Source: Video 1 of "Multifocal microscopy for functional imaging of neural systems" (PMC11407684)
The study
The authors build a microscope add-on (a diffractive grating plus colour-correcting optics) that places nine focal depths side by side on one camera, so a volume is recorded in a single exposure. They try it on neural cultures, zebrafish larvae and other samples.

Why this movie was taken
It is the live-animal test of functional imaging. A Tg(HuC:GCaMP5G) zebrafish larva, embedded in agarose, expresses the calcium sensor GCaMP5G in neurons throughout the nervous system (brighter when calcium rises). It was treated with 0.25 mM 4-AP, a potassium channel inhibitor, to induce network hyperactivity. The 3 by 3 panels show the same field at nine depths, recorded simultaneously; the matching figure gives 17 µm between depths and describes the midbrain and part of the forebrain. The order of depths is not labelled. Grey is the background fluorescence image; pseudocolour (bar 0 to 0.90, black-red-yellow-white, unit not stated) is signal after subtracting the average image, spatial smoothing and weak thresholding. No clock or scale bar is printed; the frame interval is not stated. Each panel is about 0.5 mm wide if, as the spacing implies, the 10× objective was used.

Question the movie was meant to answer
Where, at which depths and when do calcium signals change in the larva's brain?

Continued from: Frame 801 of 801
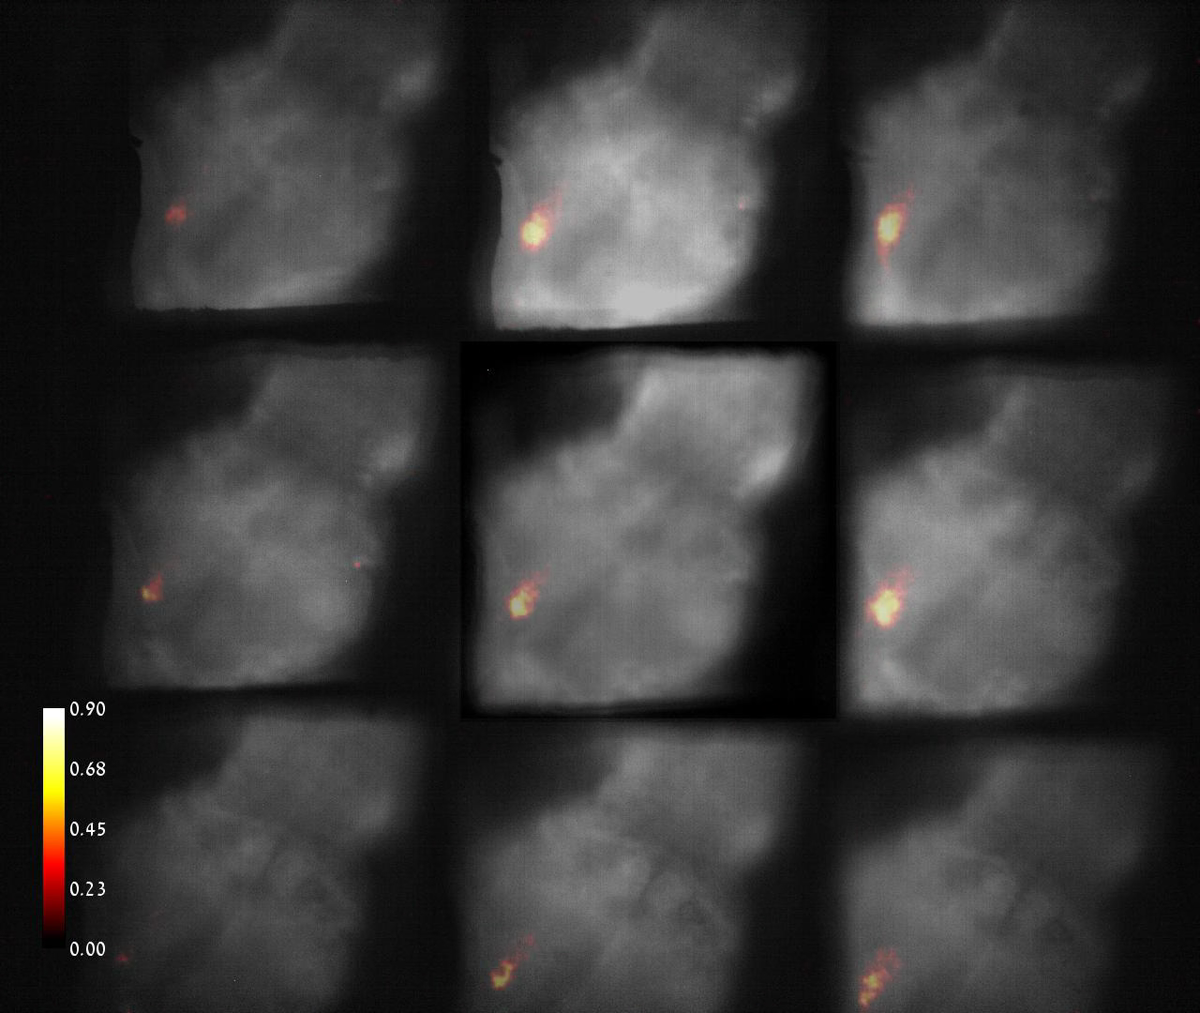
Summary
Neurons in the larva's midbrain and forebrain report recent firing through GCaMP5G, which brightens as calcium enters during spikes. 4-AP is known to prolong spikes and boost transmitter release, so excitation spreads easily until, probably, inhibition, transmitter depletion or channel inactivation stops it.

The brain is patchily active at frame 1. A midbrain site at the field's edge fires to about frame 67 with a small forebrain echo that dies out; a large forebrain burst then ignites at 79 to 81 and runs along one lateral midbrain side (88 to 104); the opposite side rekindles by 127. After a brief forebrain event at 155, forebrain and midbrain sites ignite almost together at 167, and again at 263. Forebrain bursts follow at 349 (weaker) and 371, the latter joined late by the edge site, which itself leads a smaller event at 424. The strongest forebrain response starts at frame 485, widens by 495 and is fading by 507. Afterwards the forebrain joins only weakly (540, 559), the midbrain fires locally from 565, and a long lull with faint flickers ends in another local midbrain event at 797 to 801. Activity thus alternates between multi-region bursts and confined events, and no one site starts them all.

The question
Partly. Where is the clearest answer: calcium changes recur in two forebrain territories, beside the constriction, on both lateral midbrain sides and at the field's edge (frames 1, 127, 261, 371, 495, 801).

When is answered by frame order only, because no interval is stated. Frames 79 to 81, 165 to 167, 261 to 263 and 493 to 495 show fast shared changes; 127 to 165 and 88 to 104 show slower local progression.

Which depths is the weakest answer. The forebrain repeatedly peaks at one depth, and the frame 801 focus differs in strength between depths, but depth order is unlabelled, baselines differ and scattered light crosses planes. Without an untreated comparison, the movie cannot attribute the activity to 4-AP; in other larvae, 4-AP gave larger but less frequent bursts than in controls (PMC5529444).

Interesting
1. Two recruitment modes: forebrain and constriction sites ignite within two frames (167, 263), whereas lateral midbrain activity advances gradually. Long-range connections or shared input could drive the first and local excitation the second. Timing is well supported, mechanism uncertain. Several large bursts follow a weaker forebrain event by about 12 to 22 frames (67 then 81, 155 then 167, 249 then 263, 349 then 371), which could reflect priming, but the fifth burst had no such visible forerunner. Faster timed imaging, with cuts or optogenetic silencing between regions, would test this.

2. A semi-independent midbrain hub: a site on the side opposite the long-active lateral site fires intensely near 205, 570 and 801, with weak flickers at or beside it near 660 and 733. The first two ignitions follow within a few frames of a fading forebrain event (195 to 201, 557 to 561); the last has no visible forebrain partner. Local inhibition may contain a circuit close to threshold that forebrain input can tip. Confidence is moderate for the hub, low for the forebrain's role. Blocking GABA receptors there, or stimulating either region at intervals, would test containment and coupling.

3. Thin lines near the constriction at 263, 371 and 487 to 507: these could be active axon tracts linking the regions. The main line brightens and fades with the neighbouring constriction group. Confidence is low to moderate, since tissue movement along edges could mimic them and the static grey background cannot reveal such movement. Axon-targeted calcium sensors imaged alongside a calcium-insensitive marker would separate the two.

